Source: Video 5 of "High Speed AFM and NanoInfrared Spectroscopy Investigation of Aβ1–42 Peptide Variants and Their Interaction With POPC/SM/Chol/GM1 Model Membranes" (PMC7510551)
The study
The authors use high-speed atomic force microscopy (AFM) and nanoscale infrared spectroscopy to compare wild-type (WT) Aβ1-42 peptide and two mutants (L34T, oG37C) at different aggregation stages, and test how they behave with artificial lipid membranes. There are no cells.

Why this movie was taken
It is the experiment with WT peptide that had already been left to form fibrils. A supported lipid membrane (sphingomyelin, POPC, GM1, cholesterol; samples 1 to 4 bilayers, about 5 to 20 nm high) lies on mica in buffer at room temperature, and peptide is injected into the fluid cell during imaging. Where possible, areas at a membrane/mica border were chosen. Single panel, no labels or dyes: this is a height image, brighter meaning higher. Printed clock, 1 to 1185 s; the paper gives times for this movie as seconds after injection, but whether the clock zero is exactly the injection is not stated. No scale bar; the scanned area can be shifted during filming.

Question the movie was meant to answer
What happens to the membrane and to the bare mica over time after fibrillar WT peptide is added, and where, if anywhere, does peptide material appear?

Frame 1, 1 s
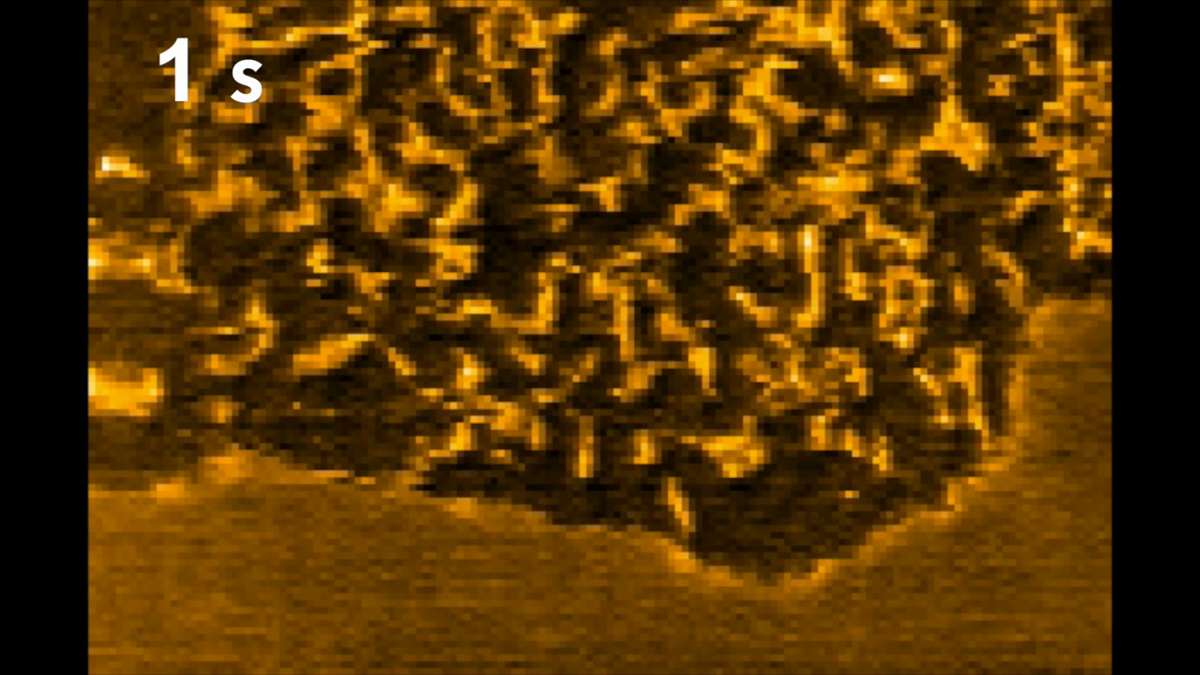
The system is a supported lipid membrane on mica, sharing buffer with pre-aggregated WT Aβ1-42. In the membrane, sphingomyelin and cholesterol pack tightly among the more fluid POPC, and GM1 exposes sugar headgroups that, in other work, promote Aβ binding (PMC8153238). Aβ1-42 stacks into β-sheet-rich fibrils. With lipid vesicles, oligomers and curved protofibrils carpet the bilayer, whereas mature fibrils barely touch it (PMC8153238). The experiment asks whether fibrillar material binds, perforates or dissolves the bilayers, or simply adsorbs to the exposed mica; negatively charged surfaces can also hold Aβ aggregates (PMC3189948).

At 1 s the membrane looks intact: it is probably the smooth, higher sheet along the bottom and right, continuous up to a sharp, slightly raised border, with no holes or deposits resolved on it. The lower area it encloses is probably bare mica, and about a third of it is already crowded with short, curved, branching or overlapping ridges that stand about as high as the membrane or higher. These are plausibly Aβ protofibrils or short fibrils that adsorbed quickly, but height alone cannot exclude lipid fragments, and no pre-injection frame is shown. The ridges thin out near the lower membrane border, leaving a strip of clear substrate. At the left margin a few taller patches may be accumulated material. The ground around them is not evidence of another lipid layer, because that margin reads high on the membrane too.

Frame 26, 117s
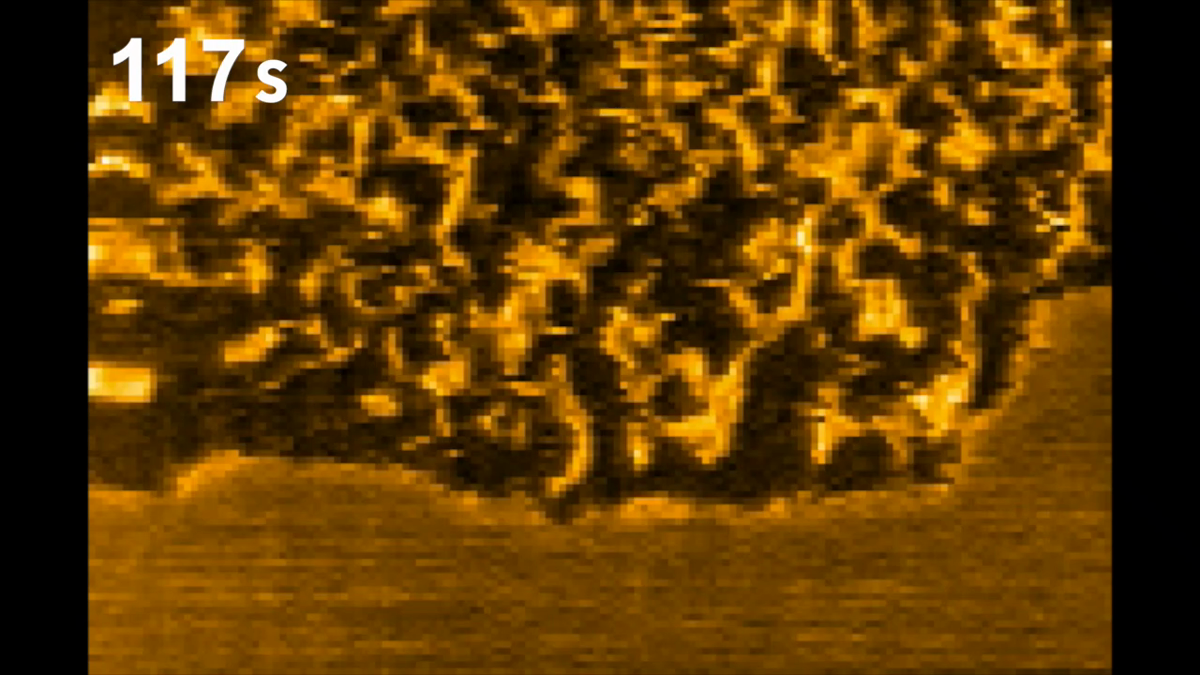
The membrane is spreading rather than dissolving. Its edge advances steadily into the deepest bay of the exposed mica, by about a tenth of the image height, with nearly all of the gain made by 98 s. A pointed recess becomes a nearly straight front, while the border farther left, the tall patches there and the ridges on the mica stay in register, so a shifted scan area cannot explain it. Lipid is probably flowing onto mica because adhesion favours coverage, and line tension shortens a concave edge; the scanning tip could assist. A small notch remains where a long ridge meets the front, perhaps because adsorbed material locally obstructs the lipid. The sheet still shows no resolved holes or deposits.

On the mica, the ridges partly rearrange from one scan to the next. Much of the pattern still matches after 19 s, but the match fades over about two minutes, so strands exchange while some hold their place. The share of mica they cover, about a third, and their typical width hardly change, so peptide is neither clearly accumulating nor coarsening into thicker bundles. Loosely adsorbed protofibrils swinging or rebinding would fit, with possible pushing by the tip, but lipid or lipid–peptide material remains possible. The clear strip at the bay is narrower, mainly because the membrane has advanced.

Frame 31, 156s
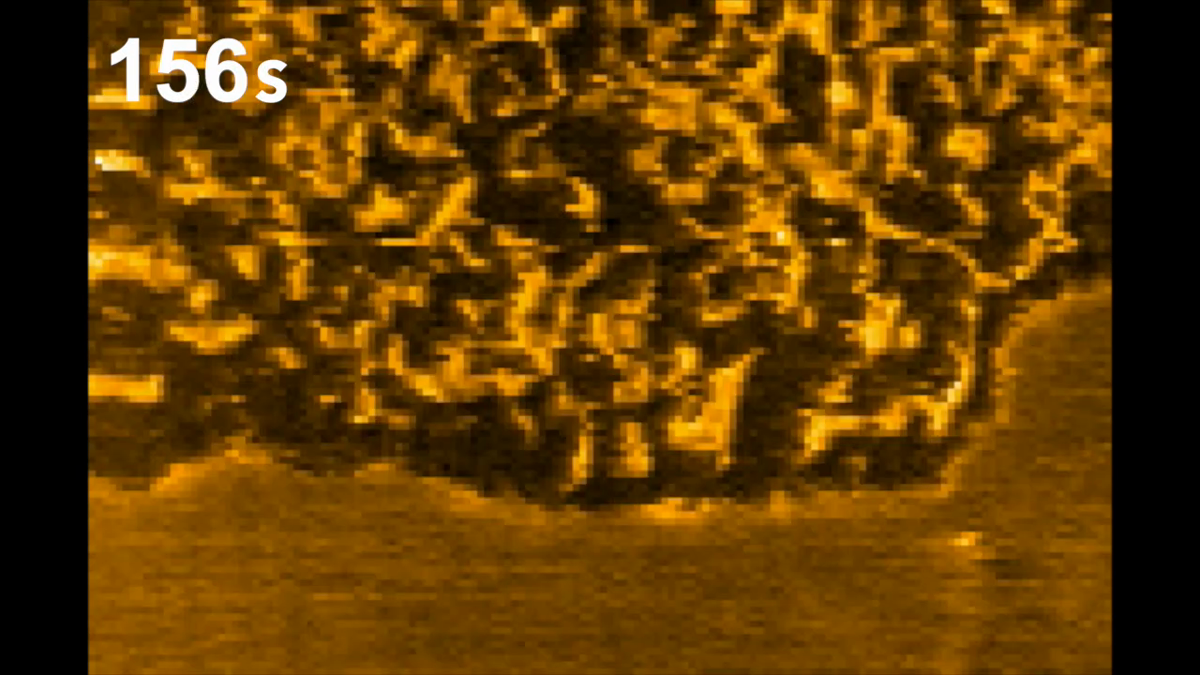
The membrane's spreading has slowed sharply. The floor of the bay is almost where it was, and the lipid edge now only rounds off its right-hand corner and fills the small notch, which fits line tension smoothing the border. Farther left the border is slightly more indented. The sheet still shows no holes, so the added material is not visibly dissolving it. One small raised spot has appeared on the membrane near the corner, possibly a first adsorbed aggregate, but it is seen only once and could be passing debris.

On the mica the ridges keep reshuffling, while a few, such as the tapered clump facing the front and the long curved strand beside the right border, stay near the same place. Probably some fibrils are anchored and others slide or exchange, perhaps nudged by the tip. Their overall coverage stays at about a third of the mica.

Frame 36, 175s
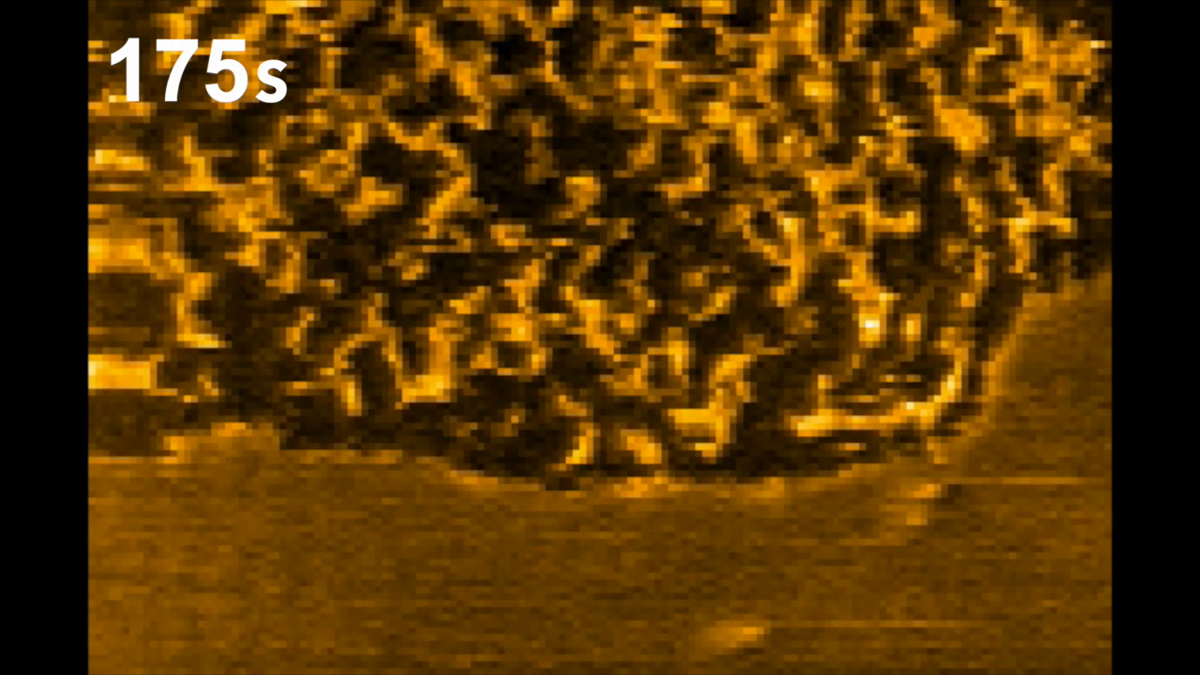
The membrane edge is barely moving, so the filling of the bay is essentially over. The border seems to step onto the mica at the right-hand corner, the bay floor and the left, but the mica ridges have shifted the same way, and the tall patches beside the left border by most of the border's own displacement. The scan area has probably begun to move while this image was being recorded. What remains after that allowance is roughly one or two scan lines, against about eleven during the filling, and cannot be separated from drift.

Raised material now lies on the membrane in at least two places, an elongated pair near the corner and a patch farther out, which weakens the idea of a single passing speck. The earlier spot is no longer where it was, and the streaks suggest loosely held particles nudged by the tip. They may be Aβ aggregates, but lipid debris is possible. No holes appear.

On the mica, a few strands persist while others rearrange. Several ridges now run parallel beside the corner, perhaps a chance arrangement of strands held near the lipid.

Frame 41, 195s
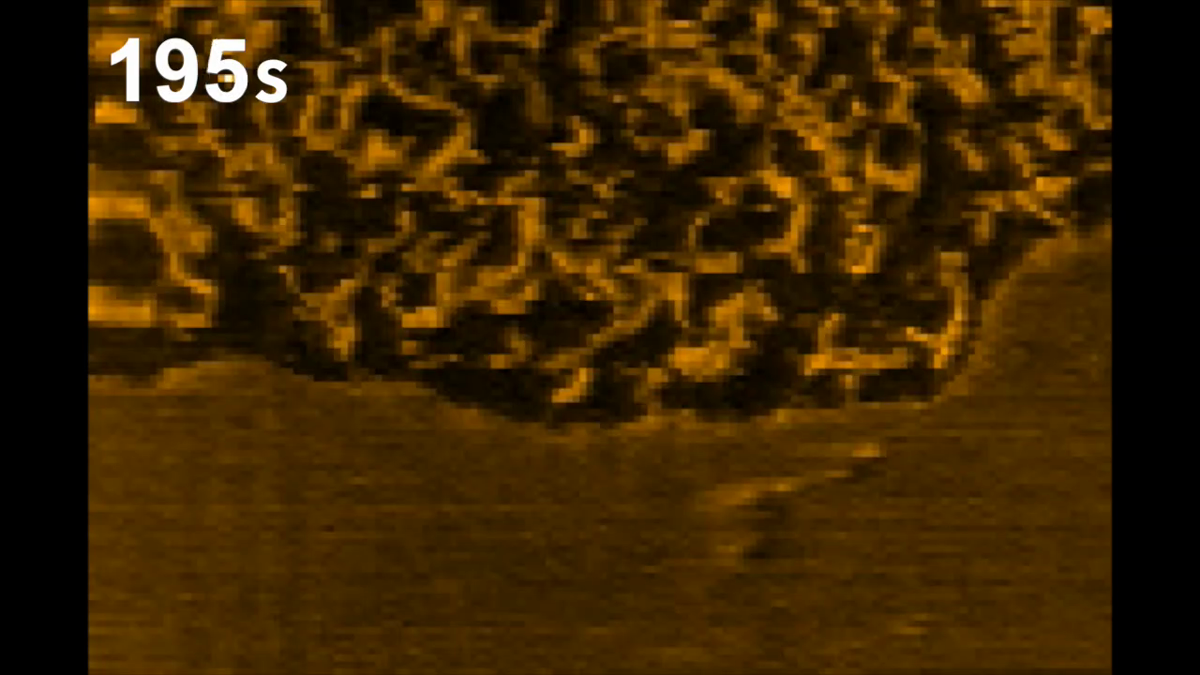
The membrane edge is holding. The whole scene, including the membrane border, the tall patches at the left and the ridges on the mica, has moved together, the ridges beside the front by nearly as much as the border itself, so the apparent advance is the scan area shifting. Allowing for that, the bay floor, the corner and the border at the left are unchanged to within about a scan line.

The clearest change is on the membrane. Below the corner, a longer, thin raised strand with a short side piece lies where neither of the earlier deposits was. It could be an Aβ fibril or a chain of aggregates gathering on the lipid, possibly at GM1, though a lipid fragment dragged by the tip remains possible. Small darker patches beside it may be a shallow local defect or tip-tracking shadow; one frame cannot decide.

On the mica, several ridges, including the clump by the front and the bent strand at the corner, persist in shape, supporting anchorage. The fine parallel ridges have mostly gone, so that arrangement was temporary. The uniform dimming is probably display scaling, not height loss.

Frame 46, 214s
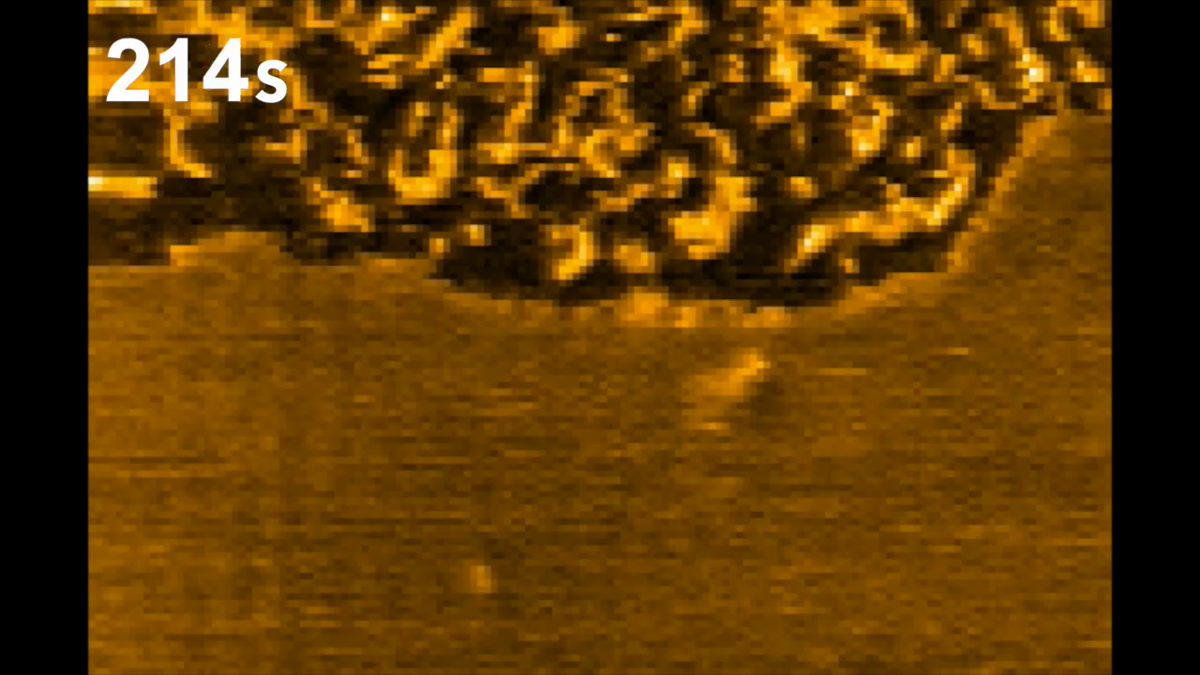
The membrane front is holding while material stays attached to the lipid. Border, tall patches and mica ridges have all shifted by nearly the same large amount, so the scan area moved; allowing for that, the bay floor and corner have not advanced, and may have slipped back slightly.

After the same correction, the shorter remnant of the strand on the membrane lies where its inner part and side piece were, while its far end is gone. At least part of this deposit is therefore attached, as an Aβ aggregate bound to lipid could be, and the rest probably detached or was swept off by the tip. The faint dark patch beside it persists weakly, but tip shadow remains likely. Raised patches now dot the membrane edge at the bay floor, perhaps peptide caught at the rim or piled-up lipid. A small spot farther out lies in newly scanned membrane, so its arrival cannot be dated.

On the mica, the clump and bent strand remain anchored, whereas the thin strands linking the ridges near the front have largely gone.

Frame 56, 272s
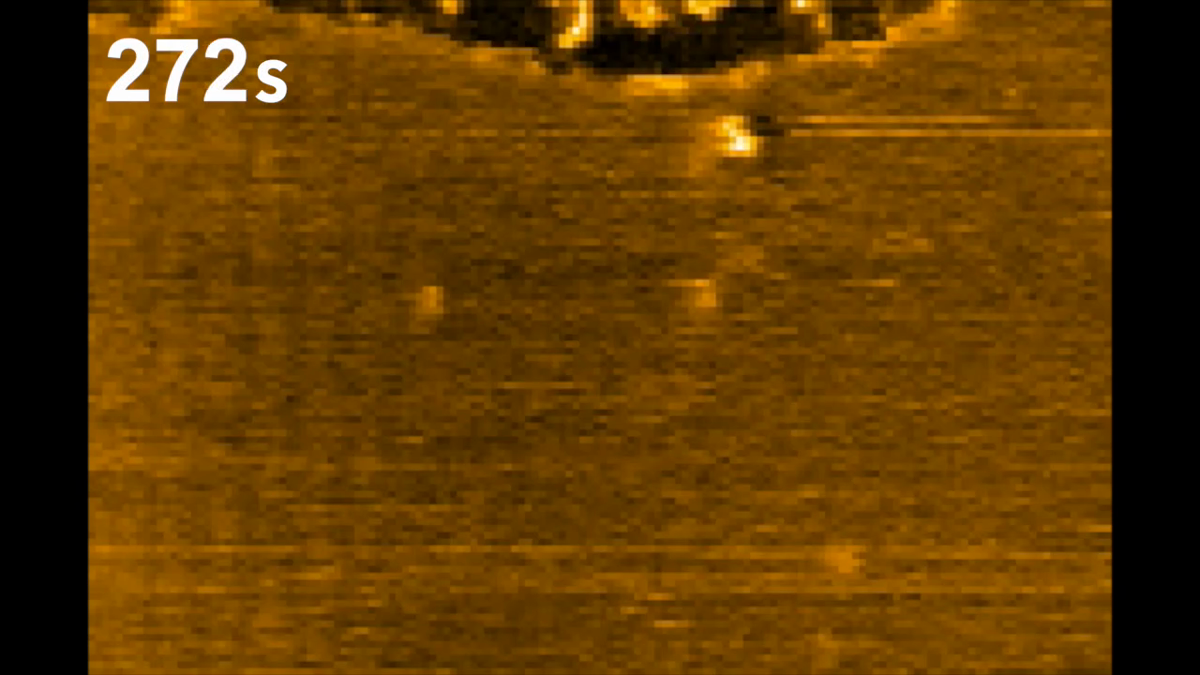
The lipid sheet is holding its edge and collecting raised material. The scan area has moved onto the membrane: the hooked ridge on the mica and the bay floor shifted together, so the front has not advanced, and little of the mica remains in view to judge its fibrils.

Relative to that ridge, the deposit below the corner stayed roughly in place but broke into pieces and regrouped, and is now a compact, taller clump. An Aβ aggregate tethered to lipid while its loose parts fold together or detach would fit, as would tip-rolled lipid debris. A smaller spot has appeared deeper in the sheet, either newly landed or shed from the clump. The isolated spot persists but has moved unevenly toward the edge, so it is probably loosely bound and sliding, perhaps nudged by the tip. The raised rim patch persists, implying attachment.

The dark flank stays beside the changing clump, favouring tip shadow over the membrane defect considered earlier. No holes are resolved in the newly scanned membrane.

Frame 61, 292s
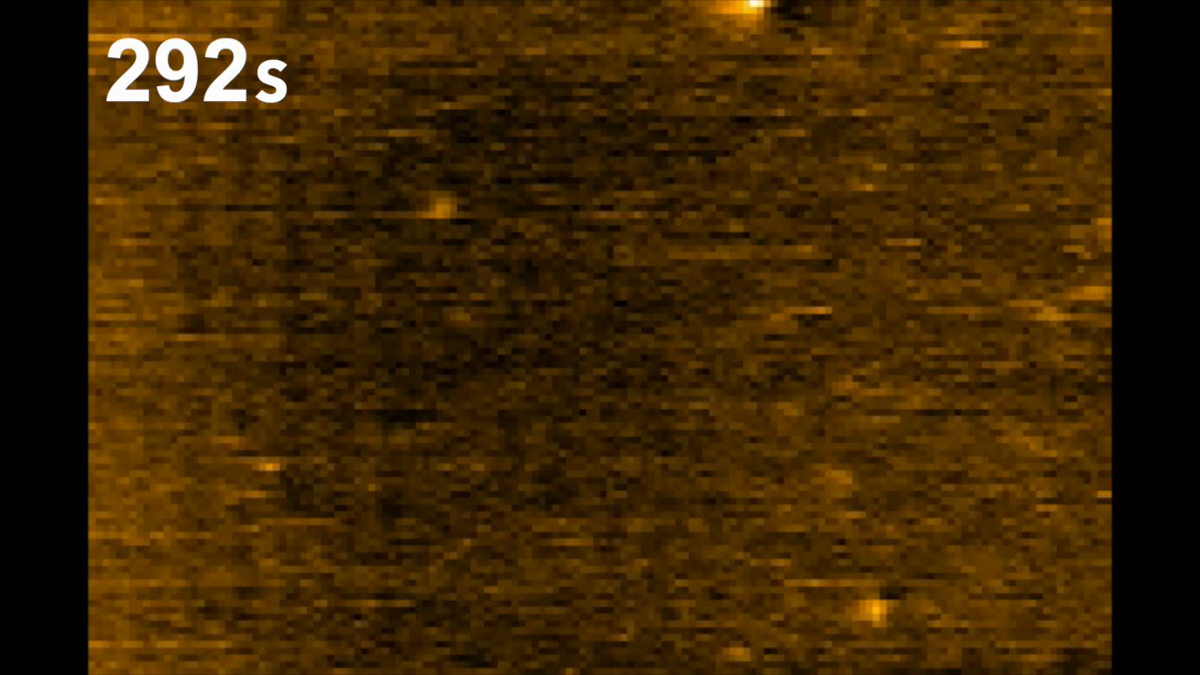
The membrane stays continuous and sparsely decorated, with no sign that the fibrillar peptide is perforating it. The scan area has moved farther onto the sheet, taking the mica and lipid edge out of view, so neither the front nor the fibrils on the mica can be followed. The broad dimming is shallow and has no border, so it probably reflects height scaling or background levelling rather than thinning lipid.

The compact clump probably persists at the edge of the view, still with its dark flank, which suggests a firmly attached deposit. The small spot at the left also persists, but the gap between it and the clump has narrowed, so at least one has probably slid. The spot nearer the clump is no longer resolved; it may have detached, been swept off by the tip or moved. Weak binding of Aβ aggregates to lipid would fit, as would loose lipid debris. The brighter spot deeper in the sheet lies in newly scanned membrane, so its arrival cannot be dated.

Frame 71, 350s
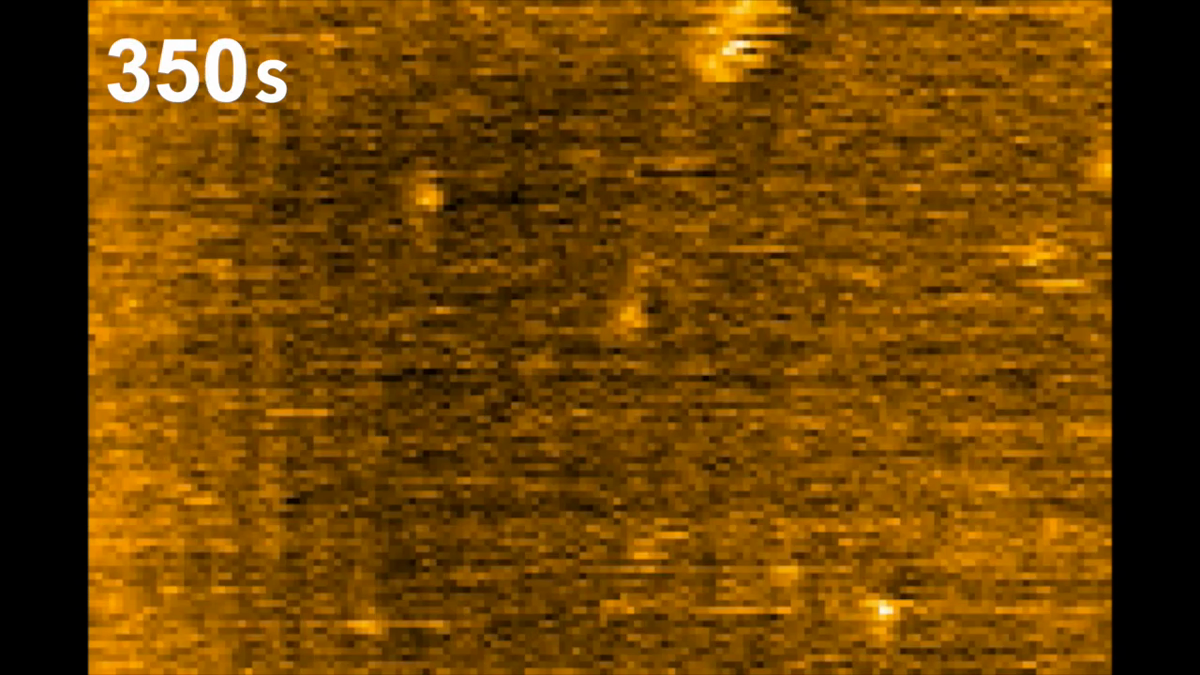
The membrane is slowly gaining deposits while staying continuous. Two small spots, one nearer the clump and one deeper in the sheet, barely move over this minute, so the scan area is nearly still and both are firmly held. Against them, a new deposit has settled on previously clean membrane between them. It appears only late in the interval, then persists, though it shifts slightly and changes outline, as a weakly bound, pivoting aggregate would. It may be an Aβ oligomer or fibril fragment from solution, or a piece shed by the clump, which repeatedly changed shape and briefly had small pieces trailing from it toward the sheet. Loose lipid debris remains possible.

The clump now shows more of itself and looks broader and streaked, probably because loosely held parts move under the tip. Other specks come and go without sticking. Faint darkening falls on the same side of several deposits, strengthening the tip-shadow reading; no holes are resolved. The overall brightening is probably display scaling.

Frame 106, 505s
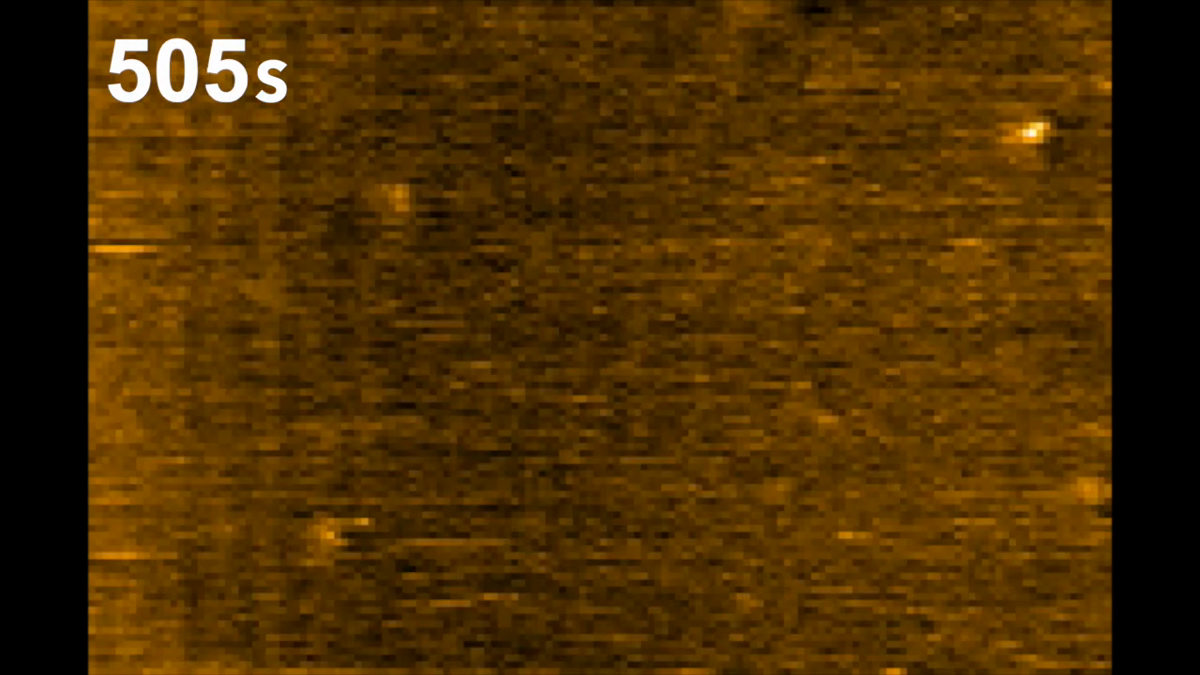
The membrane now shows turnover of weakly bound material rather than steady accumulation, and it stays continuous. The clump holds near the edge of the view for most of the interval, so the scan area moved little, although by 505 s only a faint trace of it remains. It may have slipped out of view or lost material.

The deposit that settled between the two spots lingers until 389 s, then slides, changes outline and can no longer be followed after 447 s. The spot deeper in the sheet leaves its place after 369 s. At 389 s a similar spot lies about a tenth of the view farther along, and one near the edge of the view remains there to 505 s, so it probably slid rather than detached; calling it firmly held was premature. The spot nearer the clump persists but wanders slightly. At the right, a taller deposit moves inward from the edge of the view by 389 s, then remains nearby. The spot at the lower left is recent, either newly landed or relocated.

Reversible binding or sliding of Aβ aggregates on fluid lipid, perhaps through GM1, would fit this mobility. Tip-driven dragging or loose lipid remains equally possible. No holes or growing fibrils are resolved on the sheet.

